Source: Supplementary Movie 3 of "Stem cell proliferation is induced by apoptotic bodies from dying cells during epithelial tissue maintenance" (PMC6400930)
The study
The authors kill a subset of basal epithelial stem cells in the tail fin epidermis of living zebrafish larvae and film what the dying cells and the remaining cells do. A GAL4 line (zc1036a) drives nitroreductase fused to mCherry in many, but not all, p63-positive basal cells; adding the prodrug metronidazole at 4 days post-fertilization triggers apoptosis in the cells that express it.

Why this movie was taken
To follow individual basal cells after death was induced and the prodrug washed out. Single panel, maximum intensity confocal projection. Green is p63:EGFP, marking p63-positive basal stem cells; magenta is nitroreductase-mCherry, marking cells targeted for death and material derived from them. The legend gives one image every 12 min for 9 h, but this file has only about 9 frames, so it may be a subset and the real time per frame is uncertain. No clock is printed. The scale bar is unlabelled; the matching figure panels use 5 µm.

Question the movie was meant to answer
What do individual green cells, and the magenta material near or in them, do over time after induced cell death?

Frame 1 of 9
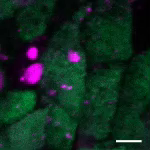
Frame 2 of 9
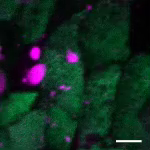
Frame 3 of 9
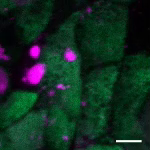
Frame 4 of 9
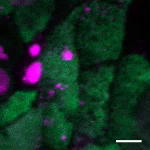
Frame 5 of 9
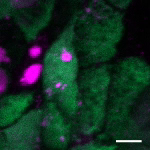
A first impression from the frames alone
A debris-carrying basal stem cell completes division and splits its mCherry cargo unequally. Seen: the cell overlaps one bright mCherry body and a speck cluster in frames 1-5. It compacts in frame 5, shows two EGFP-poor bands in frame 6, and is cleaved between them by frame 7. The body goes to the upper daughter and the specks to the lower one, and both persist to frame 9. Established: soluble EGFP is excluded from condensed chromosomes, and endolysosomal cargo is usually shared out at division without a copying mechanism. Inference: engulfing basal cells remain able to divide, and sisters can start life with different digestive loads. That could bias later growth, or it could only reflect where the cargo lay, since the body was already in the upper half well before mitosis.

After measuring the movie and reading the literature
Debris-carrying skin stem cell divides, cargo splits unequally
In one zebrafish skin stem cell that seems to hold pieces of a dead neighbour, division gives two similar-sized daughters, one with the single large piece and the other with small specks; this is the very cell printed in the paper's Figure 3f-h, and the pieces simply stayed on the side where they already lay.

Depth, a lysosome marker and further sister pairs are missing and cannot be recovered from this file. Everything below concerns one cell, one of one dividing cell seen.

The first reader's description holds. A large p63:EGFP cell beside a bright corpse overlaps one round mCherry body and some specks. It brightens and rounds in frame 5, shows two EGFP-poor bands in frame 6 and is cut between them in frame 7. Neither band alone exceeds what other strips of tissue give (0.47 and 0.40 against a control maximum of 0.56). The pair, followed by the cleft, identifies the division; calling the bands chromosomes is inference.

The daughters are similar in area (874 and 1018 px in frame 7), but the upper carries 2.7 to 4.2 times the bright mCherry of the lower. The body is clipped and outlines are hand drawn, so this is rough. The plain cause is that one large object cannot be halved, and it already lay above the future cleft with the specks below. Body and specks stay 30-32 px apart until cleavage, then move -4.9 and +5.2 px in opposite directions while the corpse and neighbours barely move. That favours cargo held in or on each half. It does not prove engulfment.

Some measurements go the other way. From frame 5 to 6 the body moves 4.2 px sideways while the cell moves about 1. It overlaps part of a dark band in projection. Speck signal falls 42% at cleavage, and the body dims 29% by frame 9 while the large corpse loses 5%; digestion and focus are not separated.

The paper already prints this. Fig. 3f-h is this cell, with different pieces in the two outlined daughters, and the text says 63.3% of dividing basal cells contained apoptotic bodies. Fig. 6 and Supplementary Figs 2 and 4 add no account of how cargo is shared. Matching times shows the file covers about 96 minutes. Movie 2, viewed in full, has one engulfing cell that does not divide; the others cannot score it.

The nearest outside result is in cultured macrophage-like cells, where beads are shared by chance and a single large phagosome goes to one daughter. No data here bear on later growth or fate.

Verdict: a real division with a real projected split, already the paper's example. What remains is an uncounted, expected detail.

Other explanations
1. Body above or below the cell, not in it. For: maximum projection; in frame 6 it overlaps the right part of the upper dark band; its 5-to-6 step differs from the whole cell's. Against: it overlaps the cell in all nine frames and moves with the upper half at cleavage, opposite to the specks. A body stuck to the surface would do the same. About 0.2.
2. Directed sorting of cargo. For: the whole large body goes to one sister. Against: body and specks kept their sides and spacing before cleavage; a single body must go to one side. n=1, untestable. About 0.05.
3. Two overlapping cells separating. Against: rounding, paired bands, new border, and daughter areas summing to 1892 px versus 1952 px for the mother. About 0.03.
4. The mCherry is the cell's own expression. Against: diffuse red is low (median 21-26) and the body is a discrete clipped spot. About 0.03.

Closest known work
Nearest: PMC6400930 (source, opened): the same cell and division, split visible in Fig. 3h. Left as new: only a rough measurement of that split in one cell.
PMC2535564 (passages read): macrophage-like cells dividing with beads or yeast; beads are shared as chance predicts, and single large phagosomes go to one daughter. Same logic, different cell and cargo, cultured.
PMC11578469 (passages read): same fish system; engulfment of apoptotic vesicles and compensatory proliferation; no passage on daughters' cargo found.
PMC11390485 (passages read): hair follicle stem cells clear corpses; no passage on sharing at mitosis found.
PMC8836802 (abstract only, not opened): unequal lysosome inheritance in human neural stem cells, linked to Notch activity; own organelles, not engulfed debris.

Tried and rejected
Automatic watershed leaked into neighbours; hand polygons used instead. Single-band significance failed against control strips. My earlier claim that the body follows the cell edge from frame 5 to 6 is withdrawn: it moves +4.2 px, the cell about +1. Whole-cell image matching is unreliable across cleavage (correlation 0.64, at the search limit). Dimming of the body as digestion is not separable from focus or clipping. Directed sorting cannot be tested with one cell.

